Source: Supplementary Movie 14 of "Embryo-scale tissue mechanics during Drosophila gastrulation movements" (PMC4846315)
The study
The authors film whole living Drosophila embryos by multiview light-sheet microscopy during early gastrulation, when ventral tissue (future mesoderm) normally folds inside, and use mutants, laser manipulation and a model to ask how cell populations around the embryo take part.

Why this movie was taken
An infrared femtosecond laser was used to cauterise tissue and fix it to the immobile surrounding vitelline membrane, along a line on each ventro-lateral side, between mesoderm and lateral ectoderm. The very bright white spots are the cauterised sites. Grey signal is the membrane marker Gap43::mCherry (cell outlines). Main panel: the embryo surface unrolled as a cylindrical projection; D* dorsal (the same tissue shown at top and bottom), LL and LR the two lateral sides, V ventral; the head-tail axis runs horizontally. Top: three cross-sections taken at the dashed lines. Printed clock in minutes, from -7.92 to 52.36; zero is a developmental reference point. Scale bars are unlabelled, probably 100 µm as in the matching figure.

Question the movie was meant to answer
How do the ventral and lateral tissues behave when both sides are fixed, at the level of the fixed sites and in neighbouring regions along the embryo?

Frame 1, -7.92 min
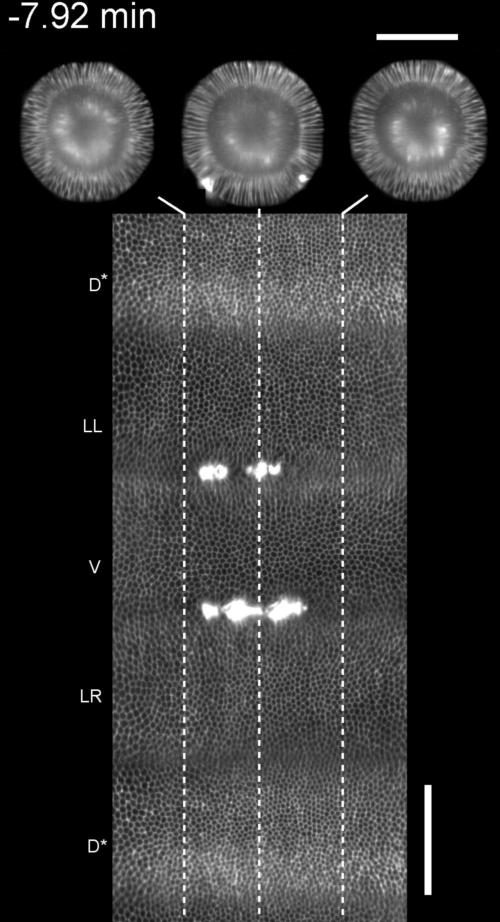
The embryo is still a simple epithelium about to begin gastrulation: a single layer of columnar cells wraps the yolk, with apical faces toward the rigid vitelline membrane. In the cross-sections, Gap43::mCherry outlines tall, radially arranged cells in an unbroken ring, and the unrolled surface shows small, fairly uniform polygons with no ventral furrow.

Normally, Twist and Snail specify the ventral cells as mesoderm. Fog signalling and Rho then drive actomyosin contraction at their apices, and the sheet bends inward. From other work, the lateral ectoderm shifts ventrally as a largely unstretched sheet, while dorsal cells thin and widen. This depends on tissue sliding beneath the vitelline membrane and on junctions carrying force between cells.

The cauterised sites should block that sliding. They flank the mesoderm over only part of the trunk: the middle section crosses them on both ventro-lateral sides, while the outer sections are free of them. The left row has a gap, so anchorage may be uneven. The experiment therefore asks whether mesoderm cut off from its lateral supply can still constrict and fold, and whether its unfixed neighbours along the head-tail axis fold normally. Anchorage itself cannot be judged until the surrounding tissue moves.

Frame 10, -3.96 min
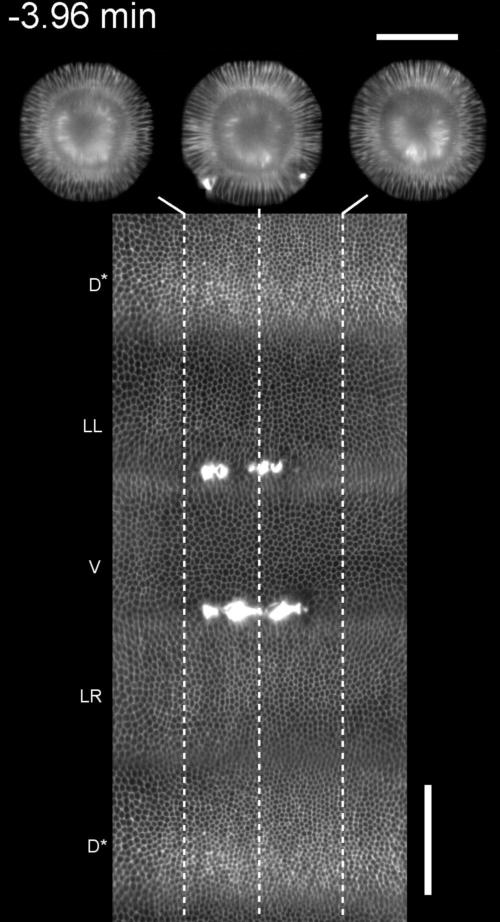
The epithelium is still poised before folding. Over these four minutes the ventral cells keep small polygonal apices without a distinct narrowed band at the midline, and all three cross-sections remain closed rings of tall cells with no furrow, either between the cauterised sites or in the unfixed trunk beside them. The lateral sheets have not shifted noticeably toward the ventral side, and dorsal cells show no clear widening.

Contractile actomyosin may already be assembling at the mesodermal apices, but Gap43::mCherry marks membrane, not myosin, so weak or unsynchronised contraction could go undetected here.

The cauterised sites hold their positions, and the cells next to them keep their packing with no spreading gap. That suggests the burns have not set off large-scale wound closure or tearing. It does not yet prove firm attachment to the vitelline membrane, because the neighbouring tissue is not pulling on them measurably.

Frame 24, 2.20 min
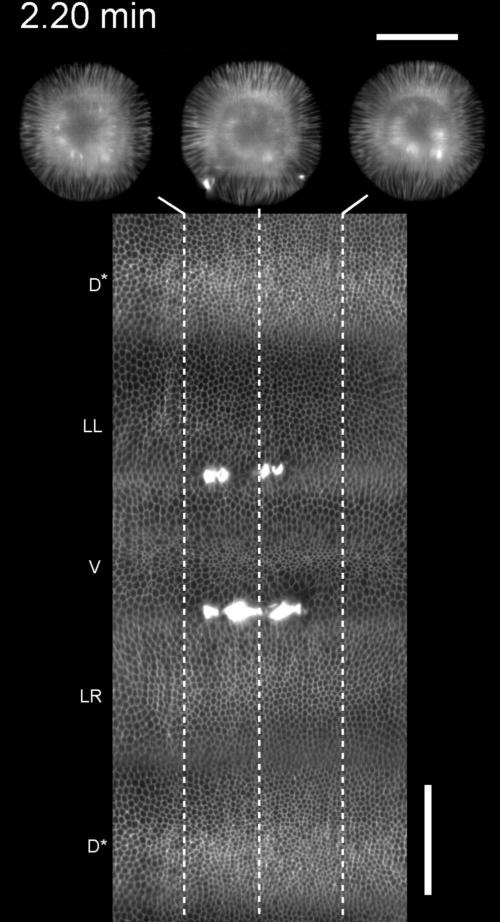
The mesoderm has begun apical constriction even though both its flanks are cauterised. From about a minute before time zero, cells along the ventral midline start to shrink while those beside them widen, and by now the midline is a band of small, crowded apices with closely packed Gap43::mCherry outlines. The band runs between the burns and continues into unfixed posterior trunk; the wider mesodermal cells beside it are probably stretched by their constricting neighbours. This fits pulsatile actomyosin contraction driven by Fog and Rho, although myosin is not labelled. Initiation therefore does not need free lateral tissue.

Constriction has not yet become folding: all three cross-sections still lack a ventral indentation. The right burns hold position, while the left ones shift slightly ventrally, perhaps through weaker anchorage or embryo drift.

Farther toward the head (probably the left end), cells on both lateral sides gather into narrow, dorsoventrally aligned rows. This is probably the cephalic furrow starting, a separate programme that marks normal developmental timing.

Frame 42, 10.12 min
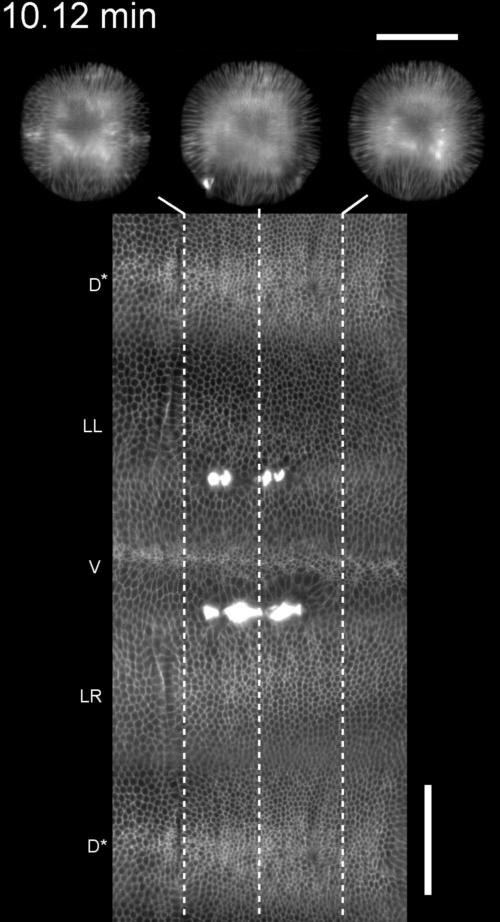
The mesoderm keeps constricting, but between the burns its contraction is stretching neighbouring cells rather than folding the sheet. The crowded midline apices tighten into a denser band, sharpest toward the head, while cells between that band and the right burns lengthen toward the midline. Those around the rear right burn fan out from it and become increasingly drawn out. That burn stays put, so it now behaves as a real anchor bearing load. The left burns creep only slightly ventrally. Probably actomyosin tension, transmitted through adherens junctions, is deforming the most compliant mesodermal cells because lateral tissue cannot slide in.

None of the three cross-sections shows a clear ventral indentation, even in the unfixed trunk. This could be delay, or resistance spreading along the head-tail axis; later frames must decide.

The cephalic furrow is now confirmed: its lateral rows sharpen into clefts within a few minutes, and inward lateral signal appears in the anterior section. The embryo can therefore still fold where it is not anchored.

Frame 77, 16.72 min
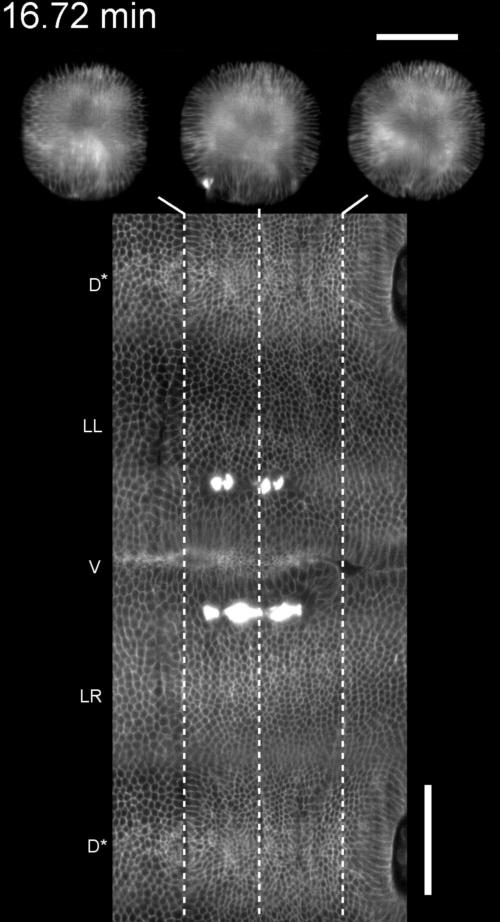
The mesoderm now folds where its flanks are free, but remains at the surface where they are fixed. In the posterior trunk the crowded midline apices sink abruptly: they still form a dense band at 14.5 min, give way to a dark groove by 15.8 min and have closed into a narrow seam by 16.3 min, while lateral cells beside it elongate toward the midline, probably pulled ventrally. In an unmanipulated embryo from the same study the groove opens at about 8.5-9 min on its own clock, so these free neighbours are probably delayed rather than blocked, perhaps held back by the anchored stretch.

Between the burns, mesodermal apices still form a broad, crowded band, flanked by cells stretched toward both anchored rows, and the middle cross-section shows no clear infolding. Contraction is probably still working against the anchors, which deny the sheet the lateral tissue it needs to bend inward. A dark, open pocket lies where seam meets band, with cells curving around it beside the rear right burn: folding appears to stall within a few cell rows of the anchorage.

A dorsal posterior cavity has also entered view, bordered by arcs of compressed cells. It is probably the posterior midgut primordium moving forward. A faint transverse groove crosses the dorsal side ahead of it, probably a dorsal transverse fold. These programmes therefore proceed without folding between the burns.

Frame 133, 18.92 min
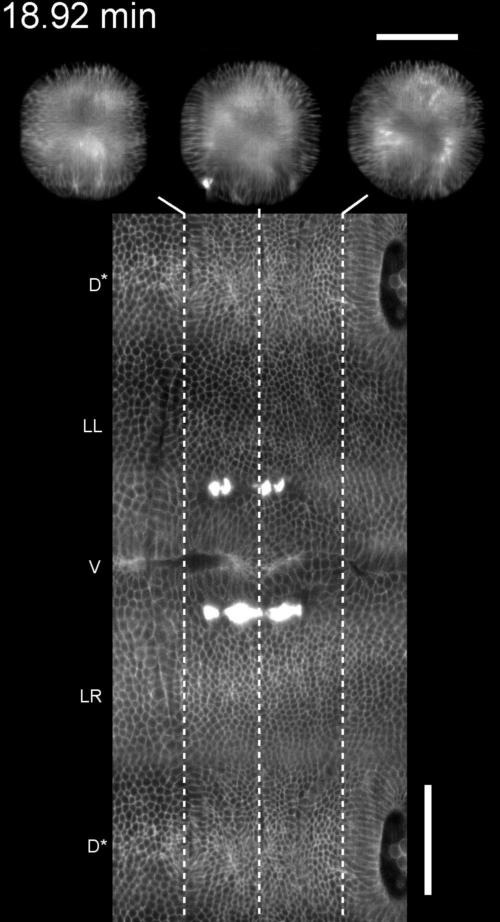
The mesoderm is beginning to sink partway between the burns, and the left anchorage is yielding. From about 17.2 min the anterior part of the crowded midline band gives way to a dark pocket, which by 18.48 min straddles the anterior section, where a small ventral notch appears, and reaches in beside the front left burns. Only then do those burns speed up, to about four times their earlier creep. They have shifted about half a cell width ventrally, and the authors mark detachment there, while the right row holds. This favours weak anchorage over drift as the cause of the earlier creep. Because the pocket opens first, the fold probably helped to pull the burns loose; release then probably lets stored contractile tension draw lateral tissue inward.

Farther back between the burns, constricted cells remain at the surface in a bent band and the middle section shows no clear fold, so resistance persists. Behind them, the open posterior pocket has narrowed into a seam.

The posterior midgut cavity advances further, now showing round cells inside, probably pole cells.

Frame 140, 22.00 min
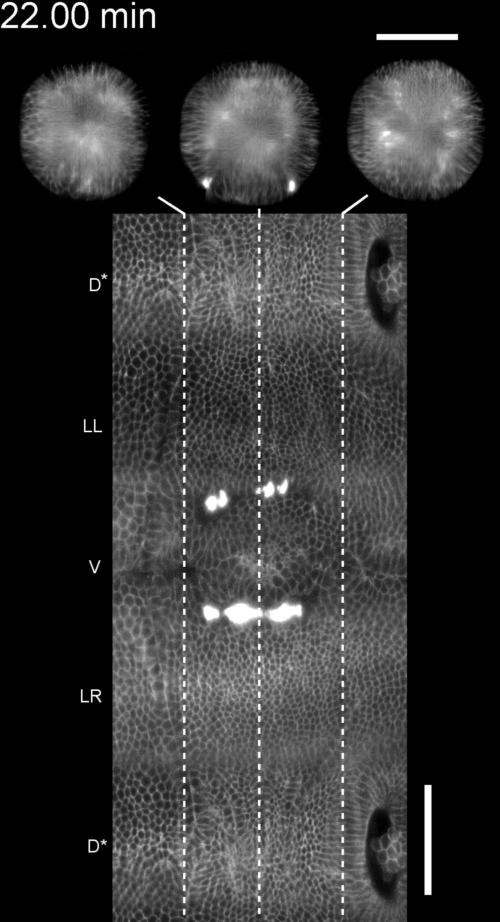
The mesoderm held between the burns partly loses its constricted arrangement without having folded. By about 21 min the rear arm of the bent band opens into separately visible small apices, and the cells behind it show wider polygonal outlines, while a compact crowded patch persists near the middle section. That section remains flat ventrally between the two burns. Probably apical actomyosin tension is falling in the rear arm, or neighbouring folded tissue is pulling its apices open; without labelled myosin these cannot be separated.

The front pocket has closed into a seam that ends near the front burns, so folding has not spread through the anchored stretch. The front left burns move another one to two cell widths ventrally while the rear left pair hardly moves, so anchorage is failing locally. The seam shifts toward the right row, which holds, perhaps because the freed left side supplies tissue.

The posterior midgut cavity, with its probable pole cells, keeps advancing along the dorsal side. Germband extension is therefore probably under way despite the blocked mesoderm.

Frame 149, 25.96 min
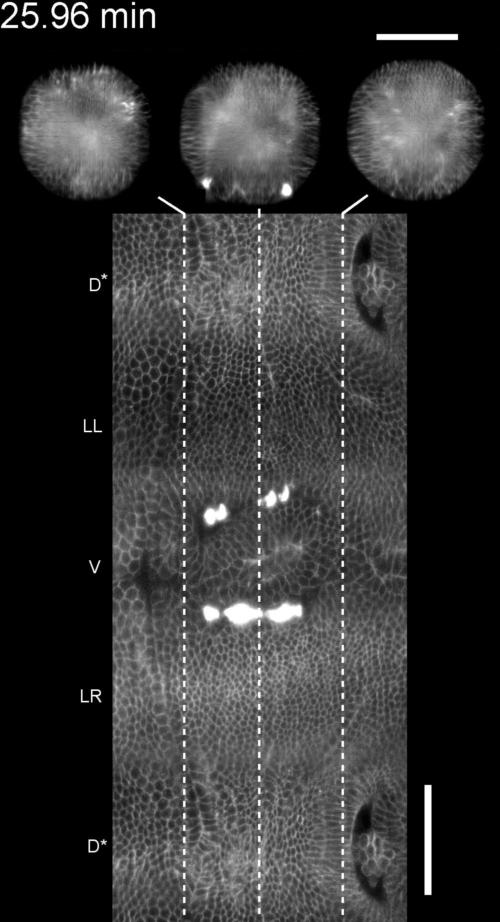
The mesoderm between the burns is now folding late. From about 24 min the crowded patch narrows as cells from both sides close over it, until only an oblique line of dense Gap43::mCherry outlines remains. The middle section, flat at 22 min, gains a ventral notch about a tenth of the embryo's diameter deep, which the authors mark with an arrowhead. Contractility therefore persisted in this patch. The cells around the line keep broad polygons at the surface, so mainly the crowded cells are going in and the stretched ones stay out.

The front left burns shift one to two cell widths ventrally, the rear left pair about one, while the right row holds. The slipping left side is probably supplying the slack for this fold, although contraction may itself be dragging those burns.

Ahead of the cephalic furrow, dorsolateral cells have broadened, more on the left. They are probably the first cycle-14 mitotic domains, which in other embryos appear on the head about 20 min after gastrulation starts (PMC12527948).

The posterior midgut cavity and its probable pole cells move another cell width or two headward. Ahead of it, dorsal cells become crumpled and short dorsolateral creases sharpen, probably because the advancing germband compresses this tissue; active dorsal folding is an alternative.

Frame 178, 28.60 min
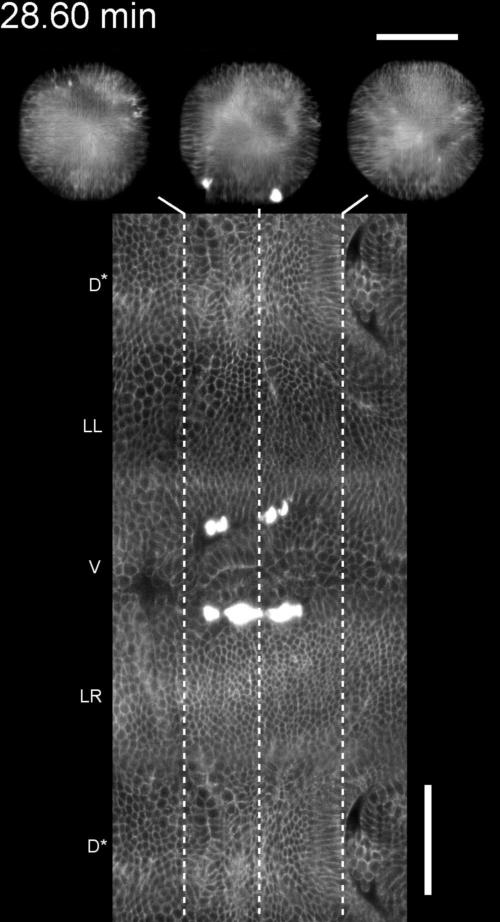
The late mesodermal fold deepens and extends headward before it closes over. By about 27.3 min its seam runs obliquely from beside the front right burns to behind the rear left pair, and the notch in the middle section reaches about a sixth of the embryo's diameter. Within the next minute or so the notch fades there and the rear part of the seam breaks up among cells with open polygonal apices, leaving a thin line of dense Gap43::mCherry outlines between the front burns. Roughly two fifths fewer cells remain at the surface between the burns than at 22 min. The crowded patch was therefore probably largely internalised in a short furrow, although some rear apices may have reopened and flow along the head-tail axis is not excluded. Cells between the front left burns and the line are drawn out toward it, so this region still seems to bear tension.

Both left pairs move one to two cell widths ventrally, and the rear pair now moves faster than the front. The whole left side is therefore sliding as a unit while the right row holds, so the lateral sheet follows one-sidedly.

Dorsally, the posterior midgut cavity advances about a cell width and narrows around its probable pole cells, and small cells curve in behind it. Probably the extending germband is following and the cavity is closing.

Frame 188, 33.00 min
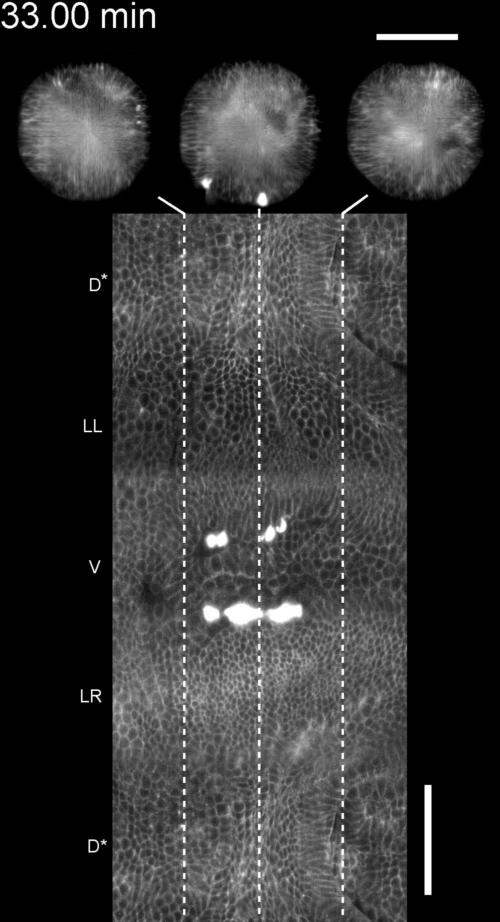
The surface ectoderm now changes more than the anchored mesoderm. On both dorsolateral flanks, most clearly on the left ahead of and behind the crease near the middle section, patches of cells acquire broad, rounded outlines, distinct from around 30-31 min, while neighbours, including the rows beside the right burns, stay small. On the anterior left flank, broad cells already begin to give way to smaller ones after 31 min. This probably reflects mitotic domains rounding up for cycle 14 division and then dividing, a timed programme known from other work; stretching by the moving germband is an alternative, since no chromosomes or cleavages are resolved.

The posterior midgut cavity narrows at its rim: its open crescent shrinks to a slit by about 32 min. Fewer probable pole cells are in view, but several stay packed against the front lip, so they have not all been carried inside. Left dorsolateral creases lengthen and one sharpens on the right, consistent with continued compression ahead of the germband.

Ventrally, both left burn pairs slide another one to two cell widths toward the right row, which holds. The strip between narrows, yet broad-faced mesodermal cells remain exposed and the middle section shows no clear furrow. The thin midline crease shifts rightward without deepening, so regained slack no longer produces effective folding, perhaps because contractility has declined or the crowded cells are already inside.

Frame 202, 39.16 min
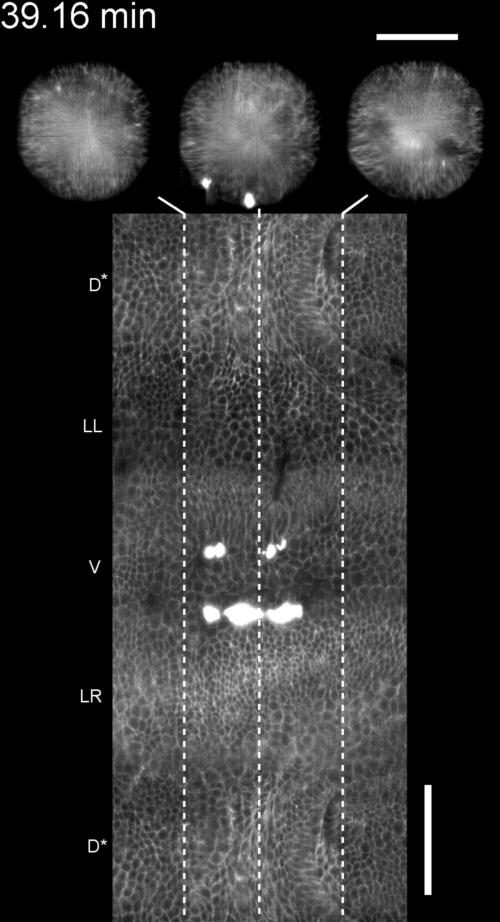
The left flank ectoderm is now forming a cleft of its own while the mesoderm between the burns gives up its last crease. From about 34-35 min a dark slit opens at the ventral end of the left crease near the middle section, then lengthens ventrally toward the rear left burns. Probably the sheet is buckling under head-tail compression as the germband pushes past a poorly mobile patch; a tear is possible, since none of the sections cuts the slit.

Between the burns, the thin midline line fades and polygonal apices stay exposed, with no furrow in the middle section. The front left burns slip about one more cell width and the rear pair nearly two, slowing after about 37 min; the right row holds. Slack without folding suggests that these remaining cells contract little.

Broad, rounded cells on the anterior left flank have largely given way to smaller ones, favouring mitotic rounding over stretch, though cleavages are unresolved.

Dorsally, the slit at the midgut rim widens into a shallow crescent ahead of the germband, whose cells now cover the tissue behind it. A cluster of rounded cells, continuous with the probable pole cells, is still exposed at its lip and moves headward with it.

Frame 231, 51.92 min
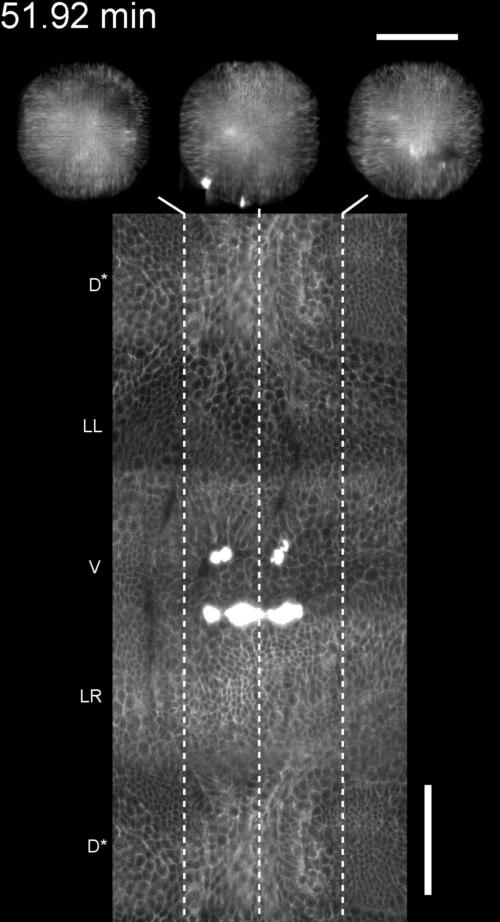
The mesodermal cells left between the burns have settled at the surface: polygonal apices remain exposed and no section shows a ventral furrow. The left row moves only about half a cell width further ventrally, with a similar shift tailward, while the right row holds. Left ectoderm cells stay drawn out and fan from the left burns, so the burns probably still load the sheet after slipping.

The left flank cleft narrows by about 43-44 min, then persists as a shallow groove without gaping, which favours buckling over a tear. From about 46 min new dorsoventral clefts appear ahead of the anterior section, first on the left ventrolateral side, then across the right, where narrow rows of cells preceded them. Continued head-tail compression or reshaping of the cephalic furrow could explain these.

Dorsally, the crescent closes by about 43-44 min, leaving large rounded cells ahead of a field of much smaller cells. The rounded cells grow out of the cluster at the old midgut lip, so they are probably pole cells that stayed outside; rounded amnioserosa cells are an alternative. The small cells are probably germband cells, newly arrived or recently divided. Their front then barely advances, suggesting slower extension.

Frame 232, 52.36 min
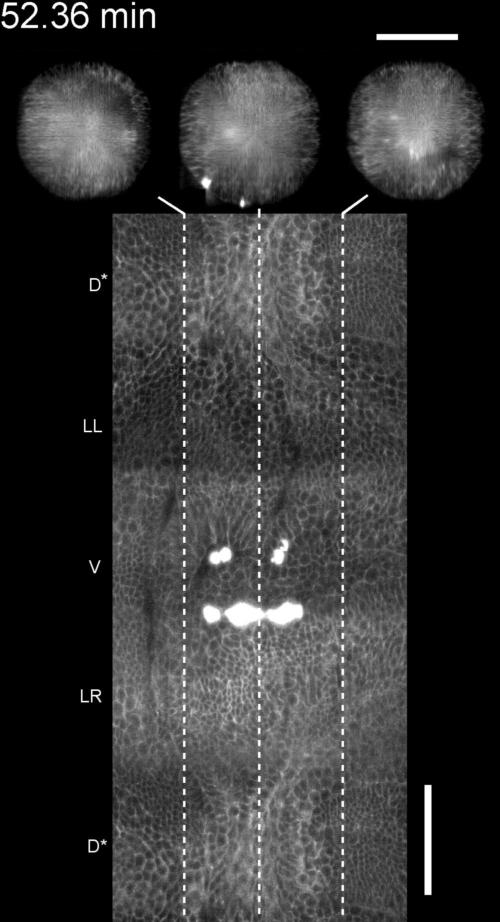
The embryo does not visibly change over these 26 seconds. Between the burns, mesodermal cells keep open polygonal apices with no new crease, and no section shows a ventral furrow. The left burns stay near the ventral midline and the right row holds its ventro-lateral position. The flank groove and anterior clefts persist, while small differences in dorsal cell outlines are too slight to count as movement.

This stillness cannot show that tension has gone, because cells still fan from the left burns and 26 seconds is too short to detect slow flow.

Across the movie, fixed flanks did not prevent apical constriction but kept the mesoderm between them at the surface while unfixed neighbours folded, so folding is largely a local balance between contraction and lateral tissue supply. Once the left side slipped, a short, late fold took in the crowded patch, but broad-faced cells stayed exposed and further slippage brought no lasting furrow, probably because contractility had declined; cautery damage to the mesoderm itself remains an alternative.

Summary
Ventral furrow formation couples actomyosin contraction at mesodermal apices, known from other work, to lateral tissue sliding in behind. At -7.92 min the epithelium was uniform and unfolded. From about a minute before time zero midline apices constricted, and by 10 min they formed a dense band, with neighbours stretched toward the burns. The posterior mesoderm grooved at about 15.5 min and had closed into a seam by 16.3 min, but mesoderm between the burns stayed at the surface. A pocket opened beside the front burns from about 17.2 min, after which the left burns slipped while the right row held. At 24-28 min the crowded patch between the rows folded in a short, late furrow and left the surface. Further slippage, slowing after about 37 min, brought no lasting furrow, probably because contractility had declined; broad apices remained exposed at 52.36 min. Meanwhile the cephalic furrow formed by 10 min, and the posterior midgut cavity, with probable pole cells, moved headward from about 15 min. Germband extension probably continued despite the blocked mesoderm.

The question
The movie answers this partly. At the fixed level, mesoderm constricts and stretches its neighbours but does not fold while both sides hold (10.12 to 22.00 min; middle section flat). After the left side slips, the crowded patch folds late (25.96 min), while broad-faced cells stay outside; lateral ectoderm is held back on the right and follows on the left. Neighbouring unfixed mesoderm folds, clearly behind the burns by 16.3 min and ahead of them by about 17-22 min, so the block is largely local. Constriction therefore does not require free flanks, but folding probably does. The unmanipulated embryo of the same study grooves at about 8.5-9 min on its own clock, so the free neighbours were probably delayed too, although single embryos do not give an exact delay. Other work also reports that anchoring lateral ectoderm blocks the furrow (PMC9081377). Left detachment makes this fixation incomplete, and cautery damage to the mesoderm is not excluded.

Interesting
The mesoderm folded soon after one anchor slipped, about 8-10 min after its free neighbours. Stored contraction may therefore stay usable for a while and then expire. In the study's other bilaterally cauterised embryo, whose burns held, the crowded ventral apices instead widened again between about 26 and 40 min with no fold. Other work shows that inhibiting actomyosin before the folding transition relaxes constricted cells (PMC8896829). The comparison rests on two embryos; releasing the anchor at set times while imaging myosin would test it.

Rounded cells resembling pole cells stayed exposed at the front lip of the midgut cavity from about 31 to 52 min instead of disappearing inside. Midgut internalisation may be incomplete, perhaps because germband movement was obstructed; confidence is low, because these could be rounded amnioserosa cells. A pole-cell marker would settle it.

A cleft opened on the left flank from about 34 min, beside patches of broad, probably mitotic cells, and persisted as a groove. Ectoderm may buckle where the extending germband meets poorly mobile tissue; mitotic domains and germband extension together cause ectopic folds in embryos lacking a cephalic furrow (PMC12527948). I am moderately confident, since it never gaped. Blocking extension or mitosis, or cauterising one side only, should abolish or relocate it, and sections through it would exclude a tear.

